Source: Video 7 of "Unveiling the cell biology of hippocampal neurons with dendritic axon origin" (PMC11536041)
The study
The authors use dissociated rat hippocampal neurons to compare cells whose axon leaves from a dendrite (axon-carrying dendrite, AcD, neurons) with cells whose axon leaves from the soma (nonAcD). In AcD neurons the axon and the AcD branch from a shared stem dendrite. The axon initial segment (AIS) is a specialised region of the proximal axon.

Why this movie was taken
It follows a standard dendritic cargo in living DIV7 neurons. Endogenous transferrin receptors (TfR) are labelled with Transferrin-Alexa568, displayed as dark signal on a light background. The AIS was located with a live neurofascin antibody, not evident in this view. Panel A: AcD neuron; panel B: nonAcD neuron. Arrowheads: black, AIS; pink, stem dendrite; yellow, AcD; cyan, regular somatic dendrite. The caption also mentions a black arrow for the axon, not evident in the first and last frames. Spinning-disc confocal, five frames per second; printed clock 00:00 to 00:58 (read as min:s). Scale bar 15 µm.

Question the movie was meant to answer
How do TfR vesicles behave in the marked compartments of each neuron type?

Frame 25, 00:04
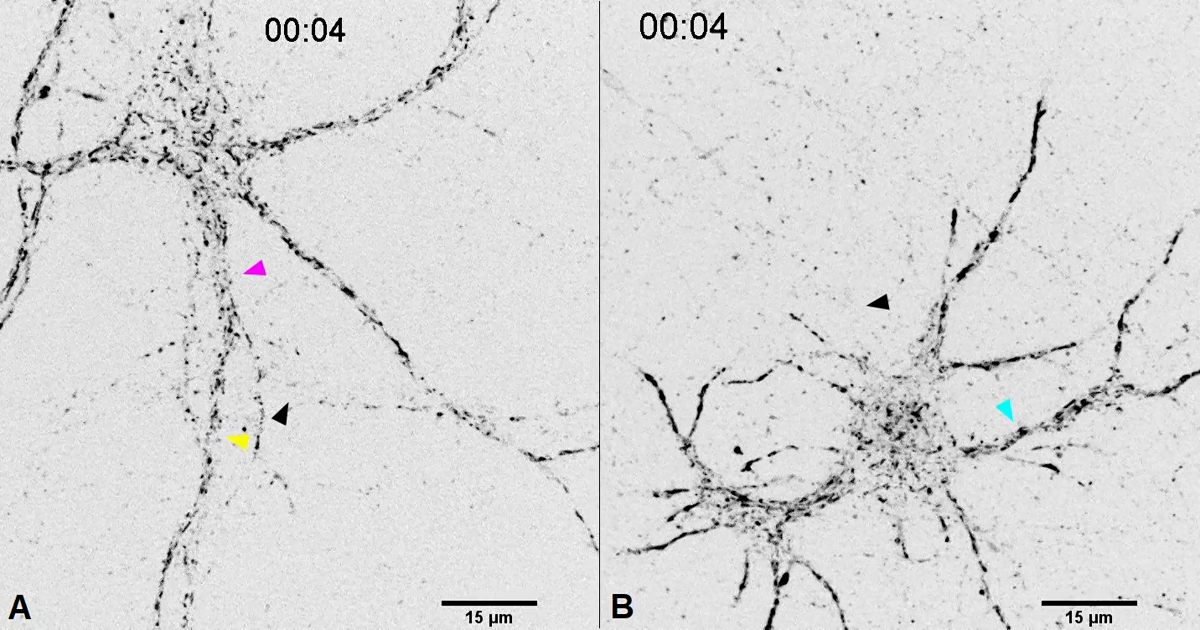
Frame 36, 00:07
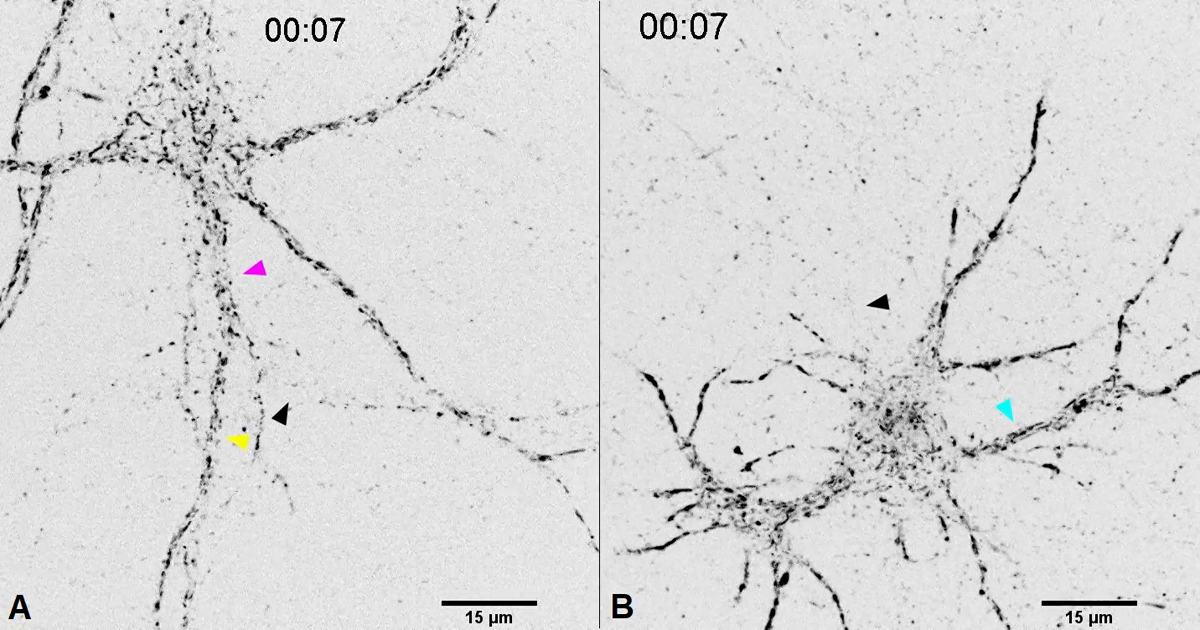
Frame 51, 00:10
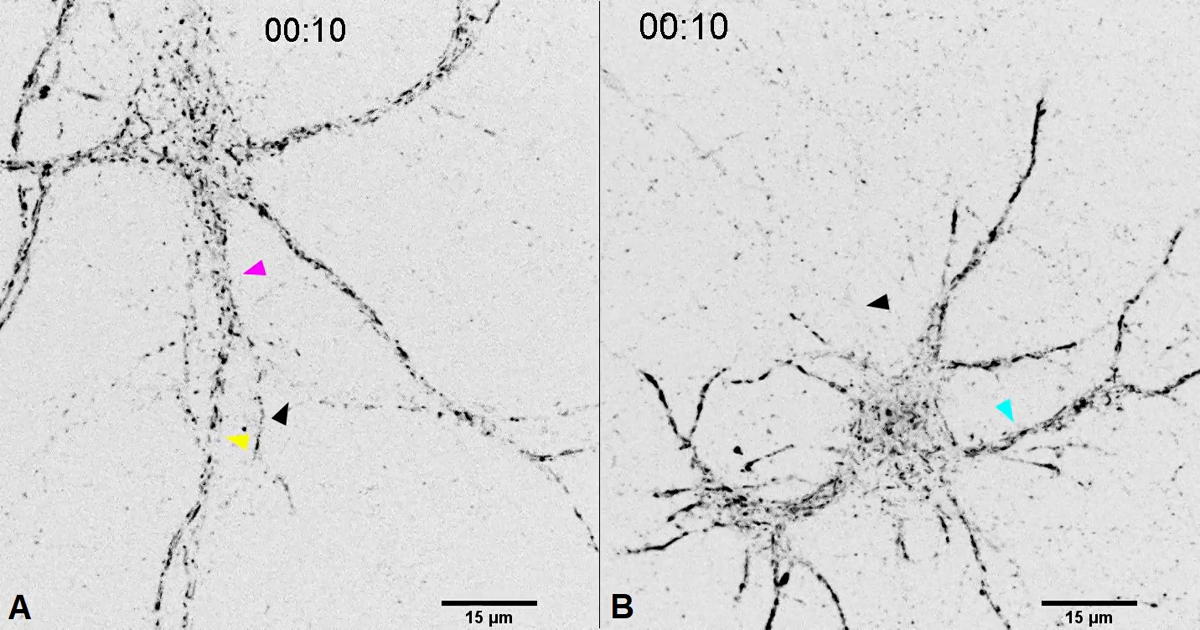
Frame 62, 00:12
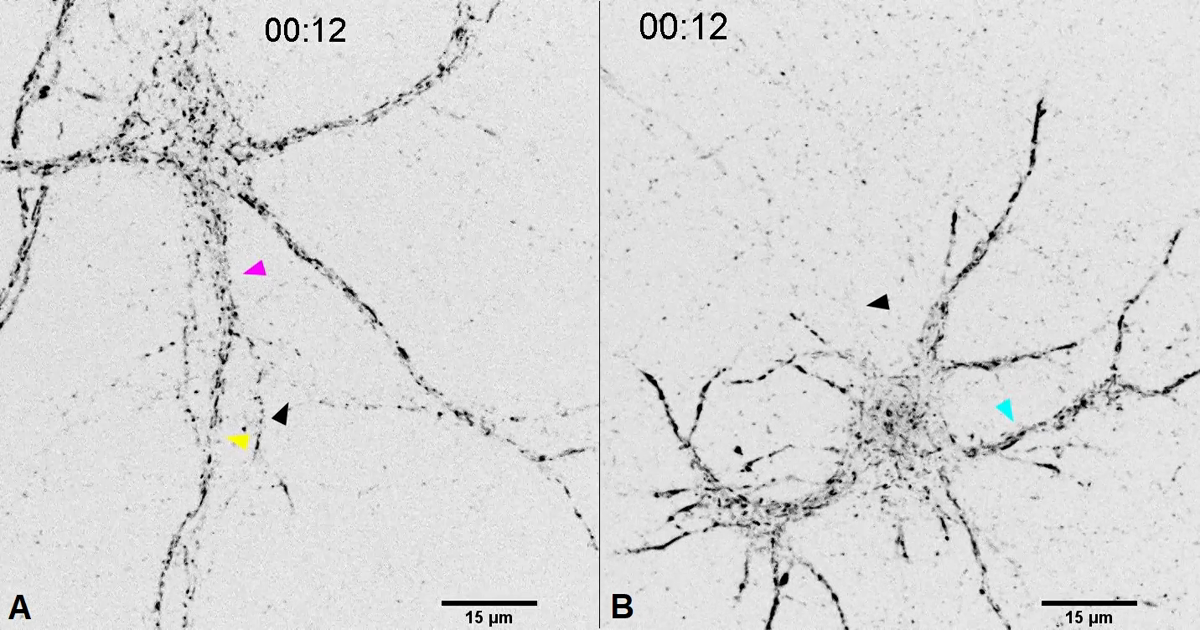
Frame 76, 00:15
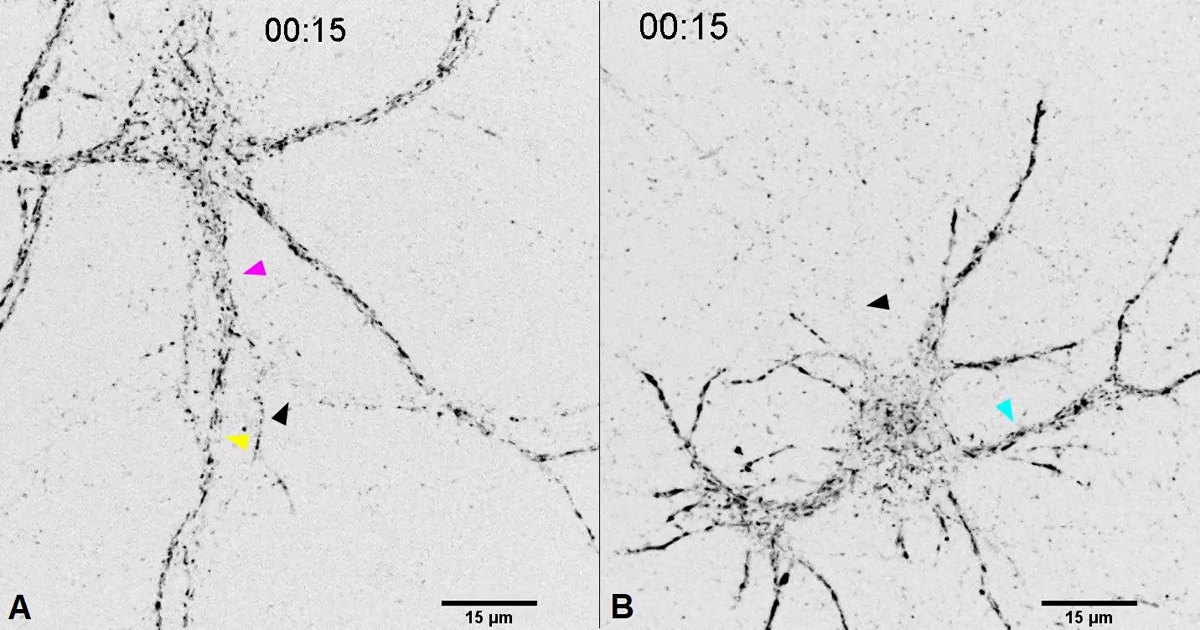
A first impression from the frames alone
A strong TfR carrier waits at the presumed axon mouth for over 20 s, then turns back as a fainter element separates and goes outward. Seen (notes 3-10): a rod about 2 µm long sits at the mouth, edges outward by about 1 µm, then returns about 4 µm to the stem around 00:23-00:27. A fainter element separates from its far side and runs the other way. Known: dendritic cargo can be stopped or retrieved at the axon entrance. Inference: the long wait could be a sorting step in which an endosome splits, with most TfR membrane sent back and a small carrier continuing outward, rather than simple reversal of one vesicle. Two vesicles lying together and parting would look the same. For an AcD neuron, this would place a decision point at the dendritic fork, away from the soma.

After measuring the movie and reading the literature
Endosome waits at axon mouth, then goes back
In one neuron, one bright transferrin-receptor endosome sat near the base of a dendrite-born axon for at least 23 seconds and then returned to the dendrite, while the small element said to split off it was most likely a separate vesicle that passed alongside and went into a different neurite.

Untested first: the motor behind the return, the identity of the objects and any AcD-specific effect. All that follows is one rod in one AcD neuron.

Neurons keep dendritic receptors out of the axon. The first reader saw a transferrin-receptor endosome wait at the mouth of a dendrite-born axon, go back, and shed a fainter piece outward, and suggested sorting by fission.

The wait and return are real (1 of 1). A rod about 2 µm long, present from the first frame, edges 1.3 µm outward, waits at least 23 s, turns at frame 116-117, pauses once and re-enters the stem by about 137. The process is very probably the axon: Fig. 4D puts neurofascin on the arc leaving this mouth, and a carrier I track past about 10 µm at frames 84-90 matches one entering the paper's AIS kymograph at about 17 s. The rod therefore parks roughly 3 µm before the plotted AIS, by hand registration.

The separation is not supported (0 of 1). The faint element lies on the stem side of the still-parked rod, resolved from it in 4 of 5 frames tested (114-117, not 113), on a track of about 2.4 µm/s. It enters a beaded neighbouring neurite, not the axon. A brighter vesicle ran the same side track inward at frames 27-49. Against this reading: the rod turns as the element passes, its signal falls by about the element's brightness, a faint spot remains behind it, and the element's origin before frame 113 is lost in noise. I leave about 10% for fission here.

One event was missed. At frames 44-46 the rod's outer end stretches and a faint carrier leaves along the axon, stalls from 52 to 84, then enters the AIS. This could be fission, but a carrier that reached the rod from the stem at 21-28 could have moved on. The data cannot decide.

The one nonAcD cell also holds a carrier at the axon base with a small excursion. No other movie shows TfR.

The paper reports the population result: TfR halted at the AIS, retrograde bias, more pausing. A review describes exclusion before the AIS, including axons that emanate from dendrites, and retrieval of escapers. A decision point at the dendritic fork is thus in print. What remains is one wait longer than the paper's 2-3 s mean pauses and one ambiguous carrier release.

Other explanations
(1) Fission at f116-117 (original reading): for, rod signal 5569±114 to 5070±72 (SE) against an element of roughly 540; turning coincides; faint residue behind the rod. Against, a neighbour leaving the measuring mask gives the same drop, and the element is resolved on the stem side at f114-115, before the rod moves. An earlier budding from the rod's stem-side edge, before f113, is not excluded. About 10%.

(2) Fission at f44-46 into the axon: for, rod stretching, departure from its distal tip, rod signal 6172 (f35-43) to 5747 (f48-90), carrier about 700. Against, a faint carrier from the stem merges with the rod image at f21-28, the f35-43 signal is inflated by the inward passer, and the level before was 5544±135 (f1-27), so arrive-overlap-leave fits equally. About 30% true fission.

(3) The rod's process is a crossing dendrite: disfavoured by Fig. 4D neurofascin, about 7%. A neighbouring neurite without neurofascin does start at the same mouth, and the element took it.

(4) Focus, drift or display artefact: static spots beside the rod do not move; under 3%.

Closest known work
PMC4814528 (review; opened) is the nearest: it reports from Farías et al. 2015 that somatodendritic carriers, with TfR vesicles as the illustrated case, are excluded at a pre-axonal zone in the hillock 'or at the base of axons that emanate from dendrites', proximal to AIS proteins, and that escapers are retrieved at the AIS by dynein or myosin. Same: cargo, culture type, place and outcome. Different: no single-endosome wait of 23 s in the passages read. Left as new: one individual example (n = 1), no new principle. Farías 2015, Al-Bassam 2012, Watanabe 2012 and Kuijpers 2016 were seen only through this review.
PMC11536041 (source; opened): population halting and retrograde bias.
PMC5581344 (abstract only): recruited myosin-V stalls kinesin cargo; a possible mechanism.
PMC3091875 (abstract only): tubular endosome fission triggers movement of the remainder; relevant only if fission had been shown.

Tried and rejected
Intensity budget as a test of fission: not discriminating; frame noise (SD 250-700 on about 5,500) and neighbour contamination are as large as the element. It came out compatible with the original reading as well as with mine. Automatic backward tracking of the element jumped to the rod at f115, so the track comes from a stem-side kymograph and consecutive frames; the path search also failed at f118-119, where frames were read by eye, and f113 was not resolved by the line profile. The method does find the plainly visible inward vesicle of f27-49 (positive control). The element's speed (about 2.4 µm/s) is above the paper's TfR means of about 1.4-1.9 µm/s, a mild oddity for either reading. Duplicate or spliced frames: none. LAMP1 and Rab3A movies: other cargoes, not used as repeats. Registration to Fig. 4D was by hand landmarks.

